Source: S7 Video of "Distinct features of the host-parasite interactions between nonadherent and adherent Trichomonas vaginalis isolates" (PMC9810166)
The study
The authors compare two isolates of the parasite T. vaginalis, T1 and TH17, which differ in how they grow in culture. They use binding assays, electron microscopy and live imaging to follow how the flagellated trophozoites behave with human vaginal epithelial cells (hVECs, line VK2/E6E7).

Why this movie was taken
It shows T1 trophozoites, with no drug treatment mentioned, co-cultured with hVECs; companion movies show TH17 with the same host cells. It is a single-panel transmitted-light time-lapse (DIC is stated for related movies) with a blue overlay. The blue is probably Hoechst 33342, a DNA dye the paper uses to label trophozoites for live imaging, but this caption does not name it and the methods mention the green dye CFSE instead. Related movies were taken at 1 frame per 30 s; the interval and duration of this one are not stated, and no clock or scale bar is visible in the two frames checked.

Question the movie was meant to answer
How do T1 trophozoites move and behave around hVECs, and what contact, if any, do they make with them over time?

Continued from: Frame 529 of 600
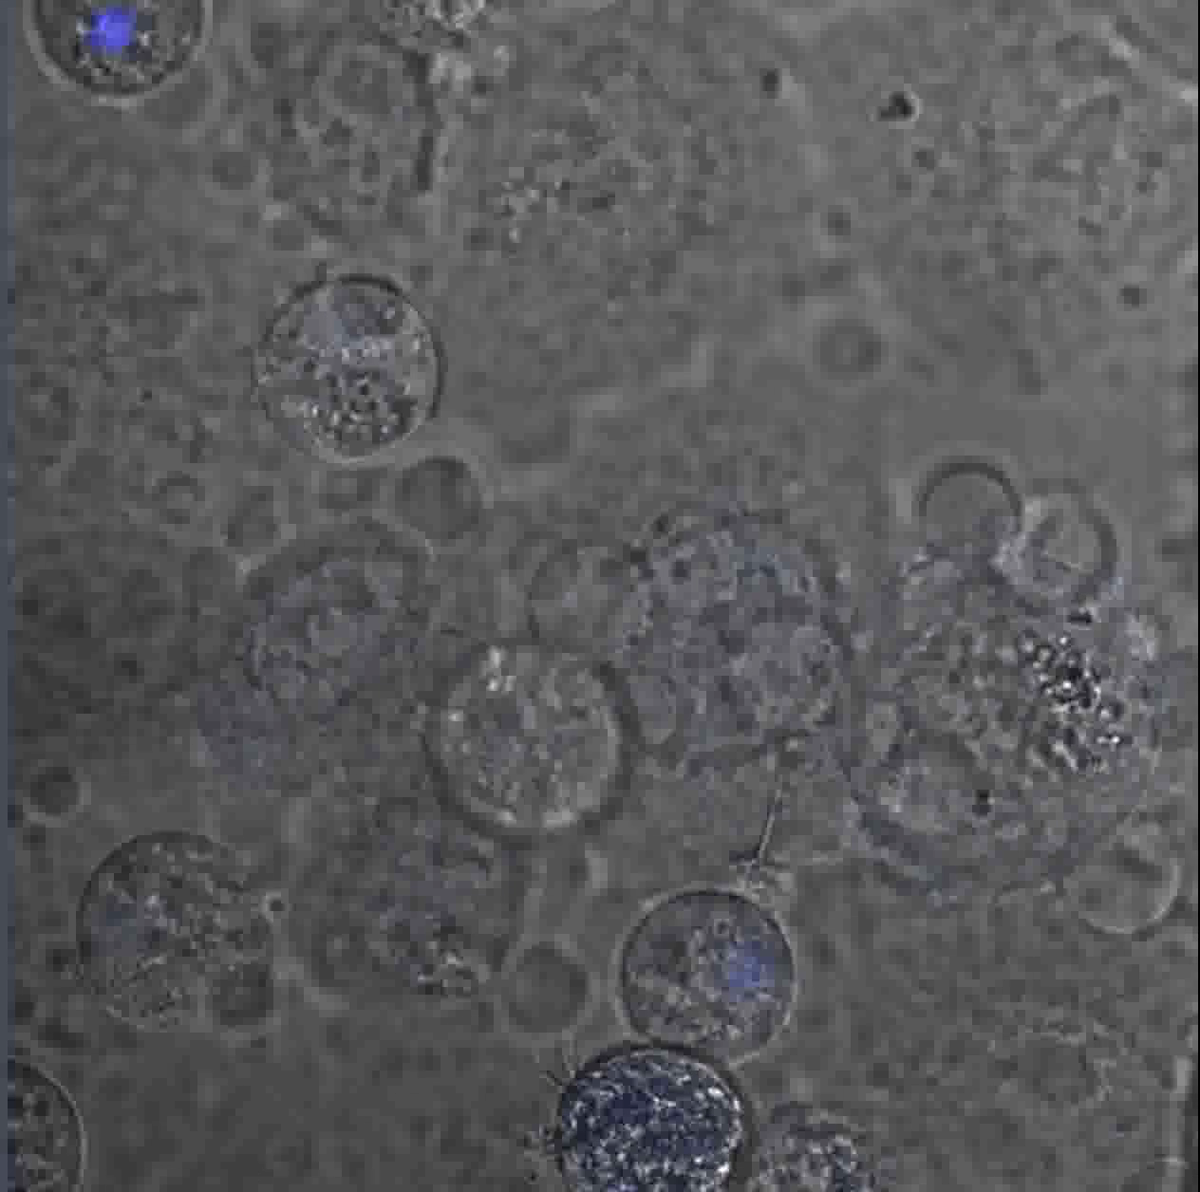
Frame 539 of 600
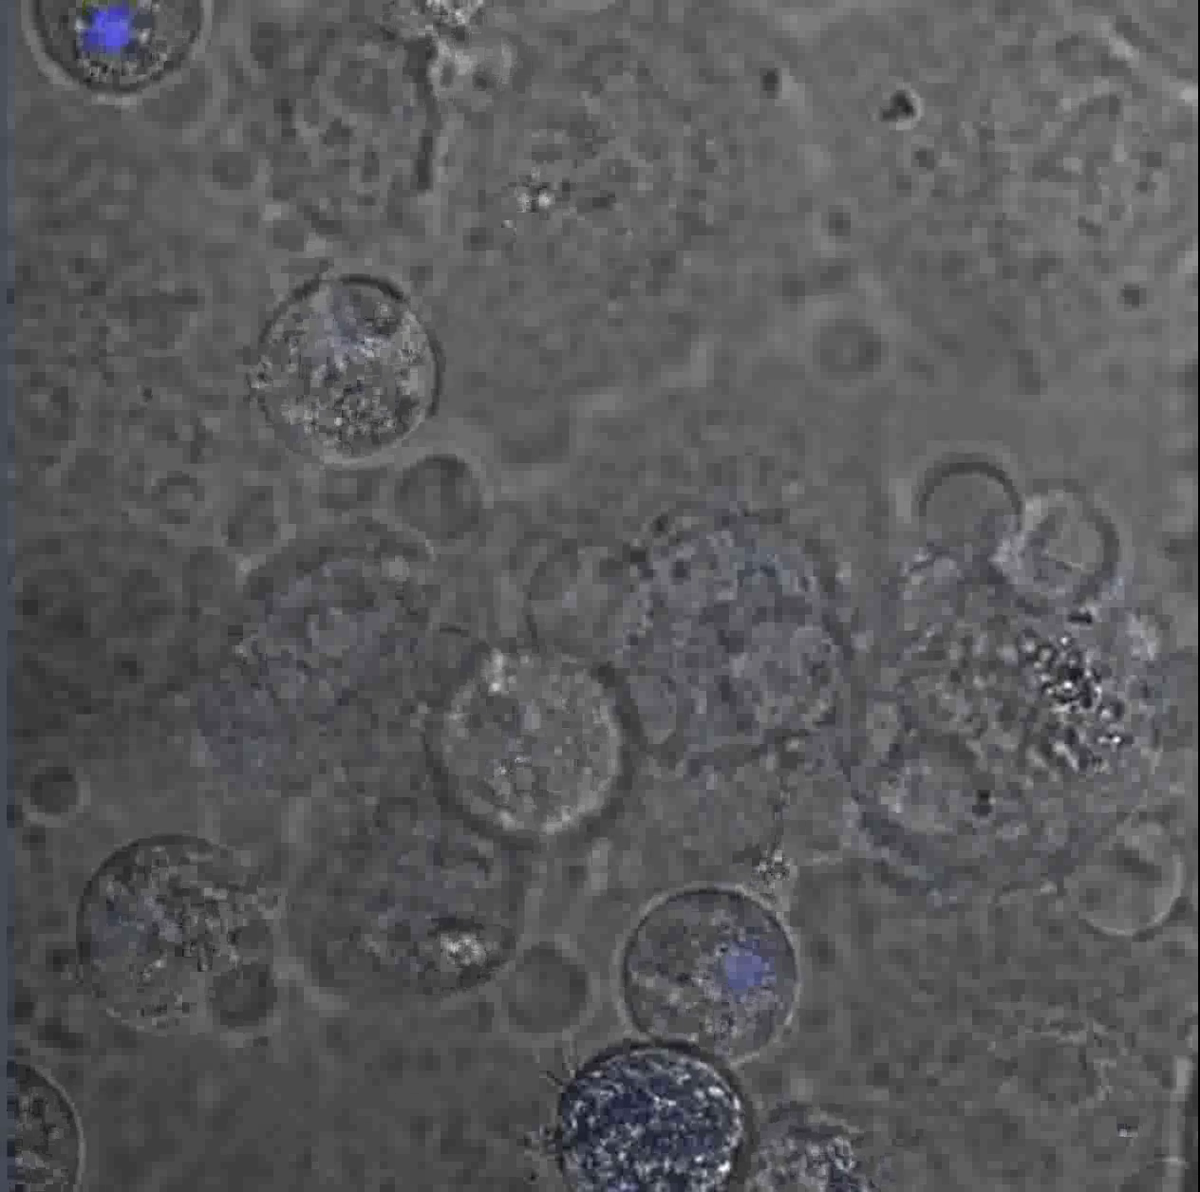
The straight process near the lower round cell stays in place but becomes hard to see. It is crisp through the first half, then softens to a faint, dotted line while the tuft at its base tightens into a compact granular clump and shifts slightly. Swinging out of focus or lost image detail is the simplest reading, because the line keeps its position and direction; retraction or beading would need the line to shorten. Nothing here shows a lasting tether, and the tuft's owner is still unknown.

The lower cell's DNA label does not recover: it stays a dim, diffuse patch at a small fraction of its earlier strength, although the cell's outline is sharp. That keeps dye loss or chromatin dispersal open alongside tilt. The cell edges sideways very slightly but keeps touching its densely granular neighbour.

In the host cell below the central cell, the grain cluster tightens early and then stays compact, while granules in the central and ruffled cells keep re-sorting within fixed outlines. Host blebs persist without growing, and no parasite spreads.

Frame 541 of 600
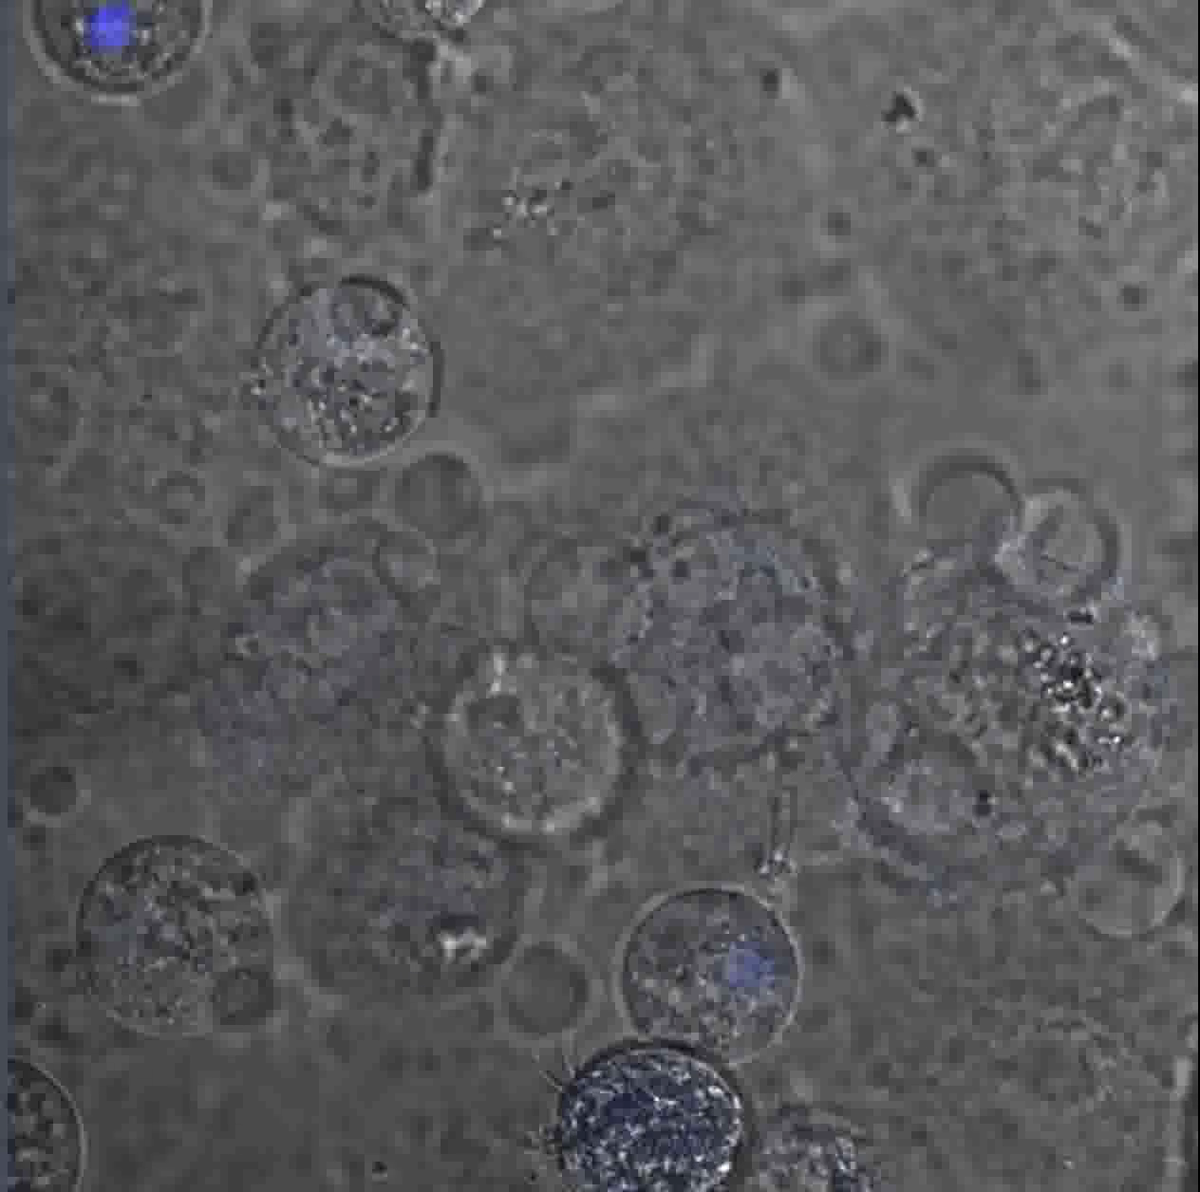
The structure beside the lower round cell is plainly double again: where a dotted line remained, two fine, nearly parallel processes rise from the clump at the cell's margin and stop short of the host. They have kept a similar length and direction since they first appeared, which fits two stiff shafts, such as flagella that are not beating, better than a thread being pulled out and retracted. Two filopodia or one folded thread are still possible. Their owner is unclear, so lasting parasite contact is not shown.

The change arrives in one step after an almost identical frame, as granules re-sort across the field, so its speed cannot be read. At that step the central cell shifts sideways very slightly, and the two-body cell's indented side looks round again, with the dark sphere inside its outline, which fits a slight roll, or the cell settling over a sphere at another level. The grain cluster over the upper host cell loosens. Host blebs persist, and no parasite spreads.

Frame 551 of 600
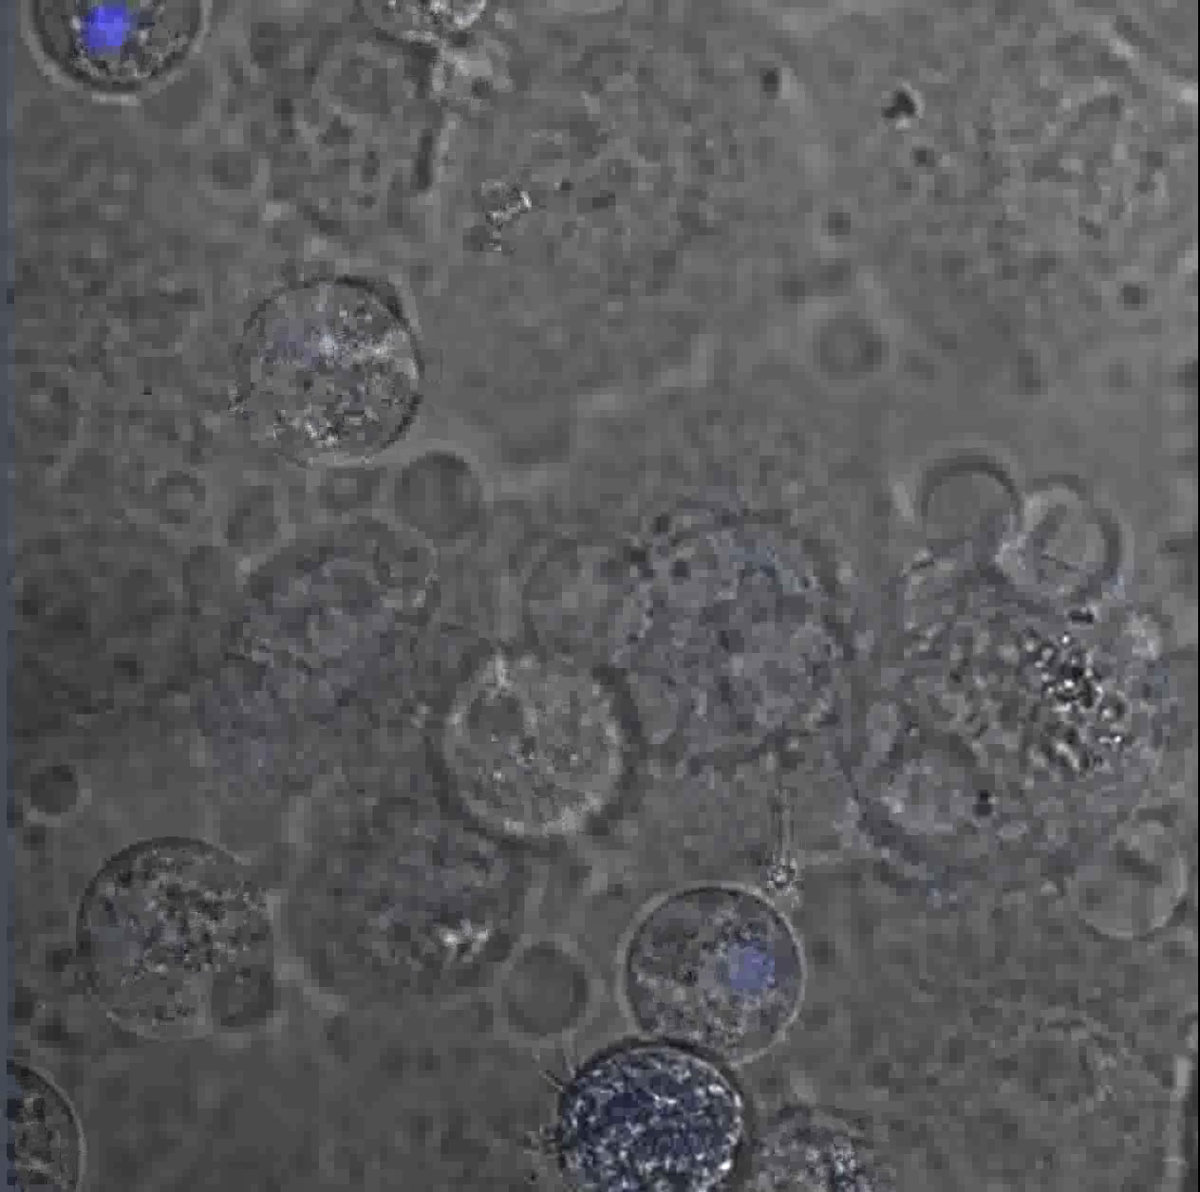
The ruffled cell resumes its slow creeping, sliding sideways by less than a tenth of its diameter while staying round, so its hold on the epithelium is still loose. As it moves, the clear round body near its upper edge is covered by granules over several frames and is no longer distinct by the end, while a bright granular band forms across the cell beneath it. That body has stayed at the same place by the host border while the cell slid back and forth, so it is probably a host bleb or surface sphere under the cell, with granules now passing over it; a vacuole discharging is less likely. A small knob on the cell's leading side also becomes less distinct.

The paired processes near the lower round cell draw together into what looks almost like a single thread, as two shafts overlapping in view would, or one folded thread. Their clump shifts slightly in the same direction as the lower cell, weak evidence that they are connected. That cell's label remains dim and diffuse. Host blebs persist without growing.

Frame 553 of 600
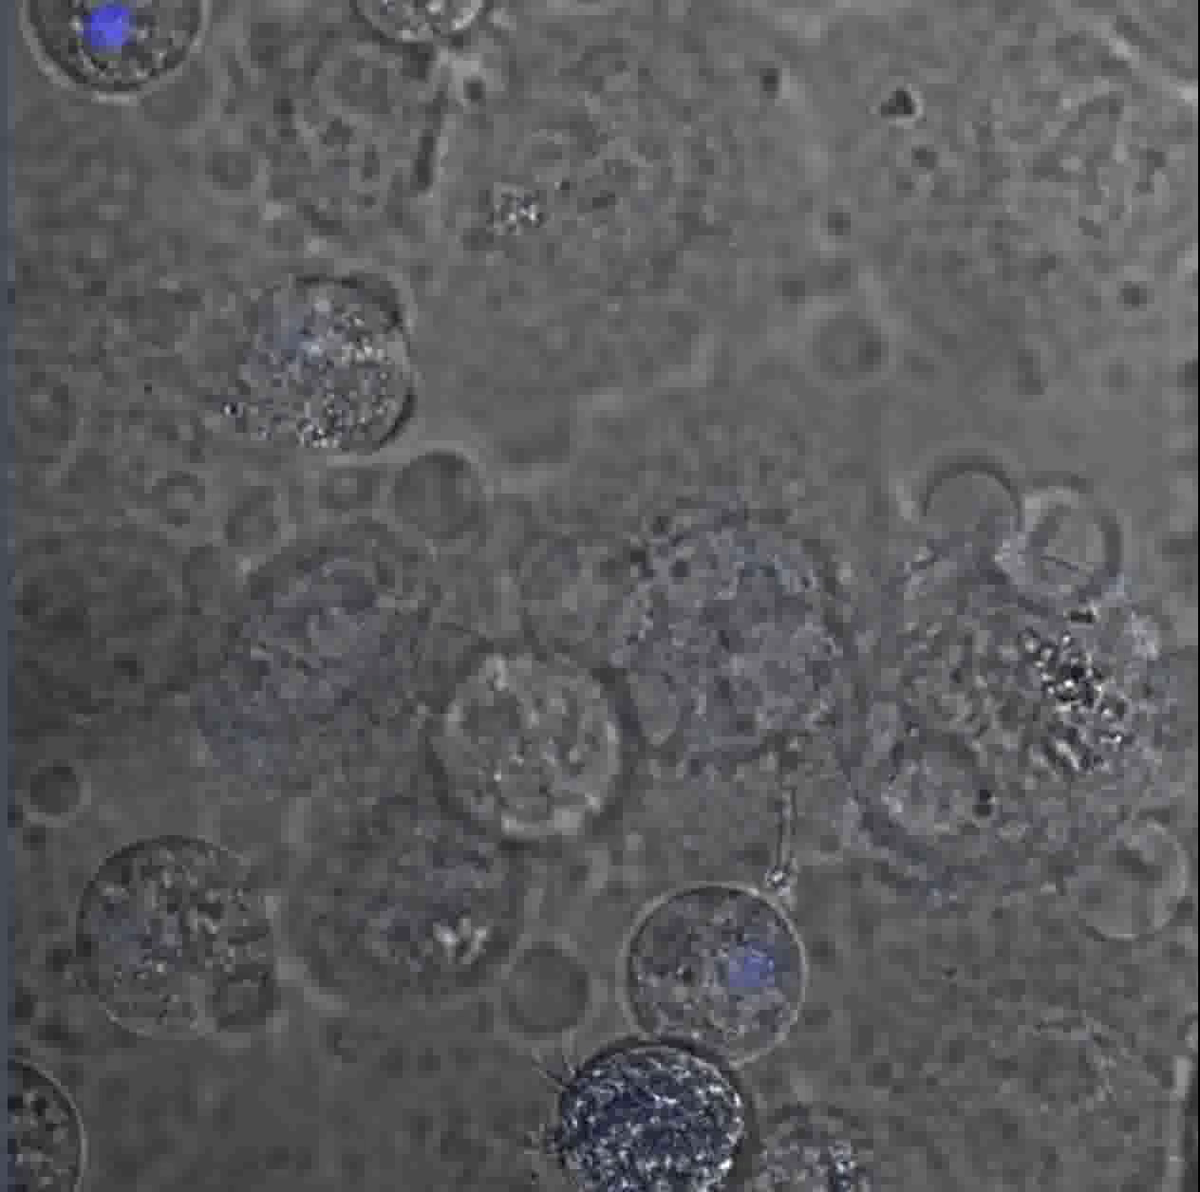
The ruffled cell slips farther from the spot by the host border, and its outline becomes uneven. The clear sphere stays where it was as the granular body moves sideways, so it now stands out at the upper margin, separated from the body by a shallow notch. Because the sphere does not travel with the cell, a host bleb or surface sphere that the cell had been covering is the better reading; a bleb of the cell's own, stuck to the surface, is possible. Granules crowd toward the opposite side, where the edge is indistinct and a small granular point projects. This could be thin, spreading cytoplasm, although tilt is likelier because the cell does not extend over the host.

The change arrives in one step after an almost identical frame, as granules re-sort elsewhere, so its speed is unknown. The thread beside the lower cell straightens toward the host fringe and looks nearly single. That cell keeps a dim, diffuse label and its contact with its neighbour. Host blebs persist without growing.

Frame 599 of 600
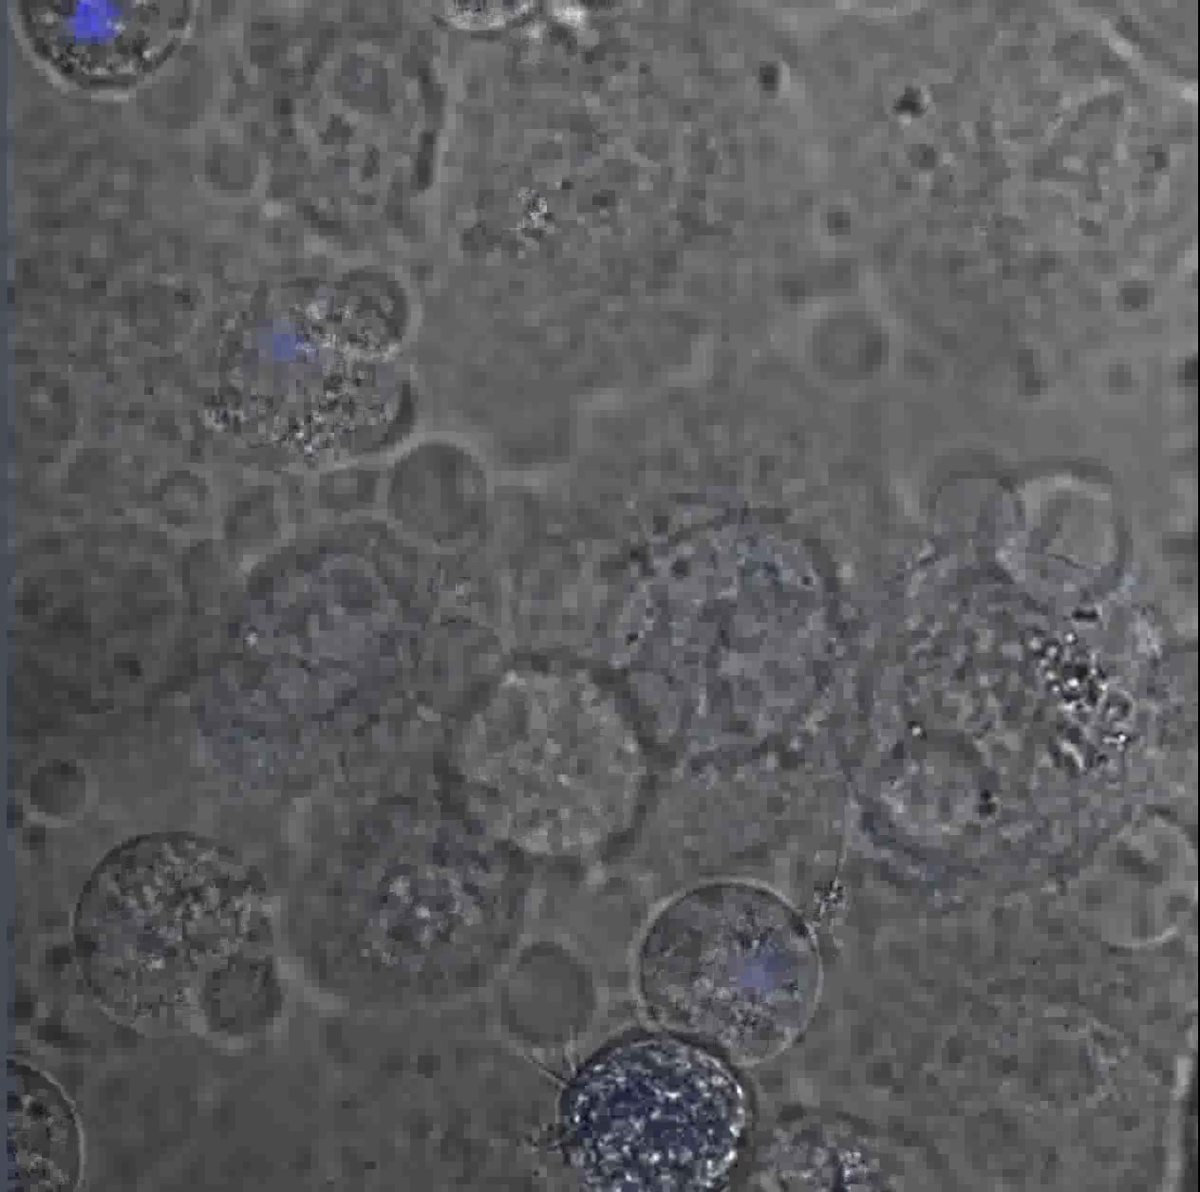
The T1 parasites end the movie rounded and only loosely placed on the epithelium, and far less mobile than at the start. The lower cell slides slightly over its densely granular neighbour, and the clump with its straight shafts creeps along its margin toward the large fringed host cell. Partway through, short strands join clump to margin, strengthening the case that the lower cell owns or carries it. The shafts now point toward the fringed cell rather than the one they faced earlier, so they are not a stable tether; flagella that no longer beat would fit.

The notch between the ruffled cell and the clear sphere deepens into a cleft, while the sphere keeps its place, still favouring a host bleb or surface sphere beside the cell. The ruffled cell's nuclear label partly returns, so tilt or focus explains at least some of its earlier loss, whereas the lower cell's label weakens further. The central cell drifts a little as its granules blur, while a clear sphere shows beside it.

Host blebs remain, so the epithelium is injured, but no spread parasite or lasting contact links T1 to that injury.

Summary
Rounded cells, probably T1 trophozoites, rest on a vaginal epithelial sheet and lose mobility as the sheet blebs. With no clock or stated interval, times are frame numbers; image detail renews every 12 frames, so single-step changes cannot be timed. In the first 50 or so frames the ruffled cell spins about one and three-quarter turns in one sense, its granular fringe going round with its nucleus, while the two-body cell turns the opposite way. Beating flagella on loosely held cells fit this best. Afterwards most cells are parked; the ruffled cell slips off a host border (217–349) and creeps back (350–461).

The fringed host cell raises a small clear dome by about 253. Domes swell into big spheres by 461, similar spheres appear around other host cells, and host cells gain a faint label. Membrane lifting off a weakened cortex is likely; secreted parasite factors or imaging stress could drive it. Meanwhile the DNA label weakens in the two-body, ruffled and lower cells. Late on, the lower cell slides over its granular neighbour, paired straight shafts stand near it (from about 499), and the ruffled cell slides off a clear sphere that keeps its place.

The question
The movie answers partly. The probable T1 cells spin, turn or creep by small distances and make only loose contacts; none clearly becomes amoeboid. This agrees with other work in which T1 kept its flagellate form and touched hVECs only at random, while TH17 became amoeboid and crawled (PMC10434240), although no cell here swims freely for long in view. The longest contact is between the lower cell and its granular neighbour (1–599), and even there the cell slides by nearly half its diameter. The movie cannot show the contact plane or resolve a flagellar beat, and some round cells could be detached host cells. It cannot link T1 to host blebbing, or itself compare T1 with TH17.

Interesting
1. Host blebs form away from any spread parasite (about 253 onward), with a faint label rising in the same host cells from about 217. This could mean soluble parasite toxins or proteases, or phototoxicity; defocus alone does not explain a haze confined to those cells, but autofluorescence could. I am confident of the blebbing, not of its cause. Image hVECs alone, with T1-conditioned medium, and with protease inhibitors, under the same illumination.

2. Spinning stops by about 50, and compact DNA label later fades cell by cell: two-body (gradual, nearly gone by 445), ruffled (by 499, partly back by 578), lower (490–505), while the field-edge cell stays bright. Tilt explains part; stress, dye loss or pseudocyst-like rounding may explain the rest. My confidence is low. Use z-stacks, a viability dye and a second, stable parasite label.

3. Two straight, parallel shafts rise from a refractile clump by the lower cell and keep a similar length while their direction changes. They resemble the flagellar tuft of TH17 cells in a companion movie, but could be membrane protrusions or host filopodia. Confidence in the shafts is good, in their owner low. Label flagella and each partner's membrane separately and image quickly in three dimensions.

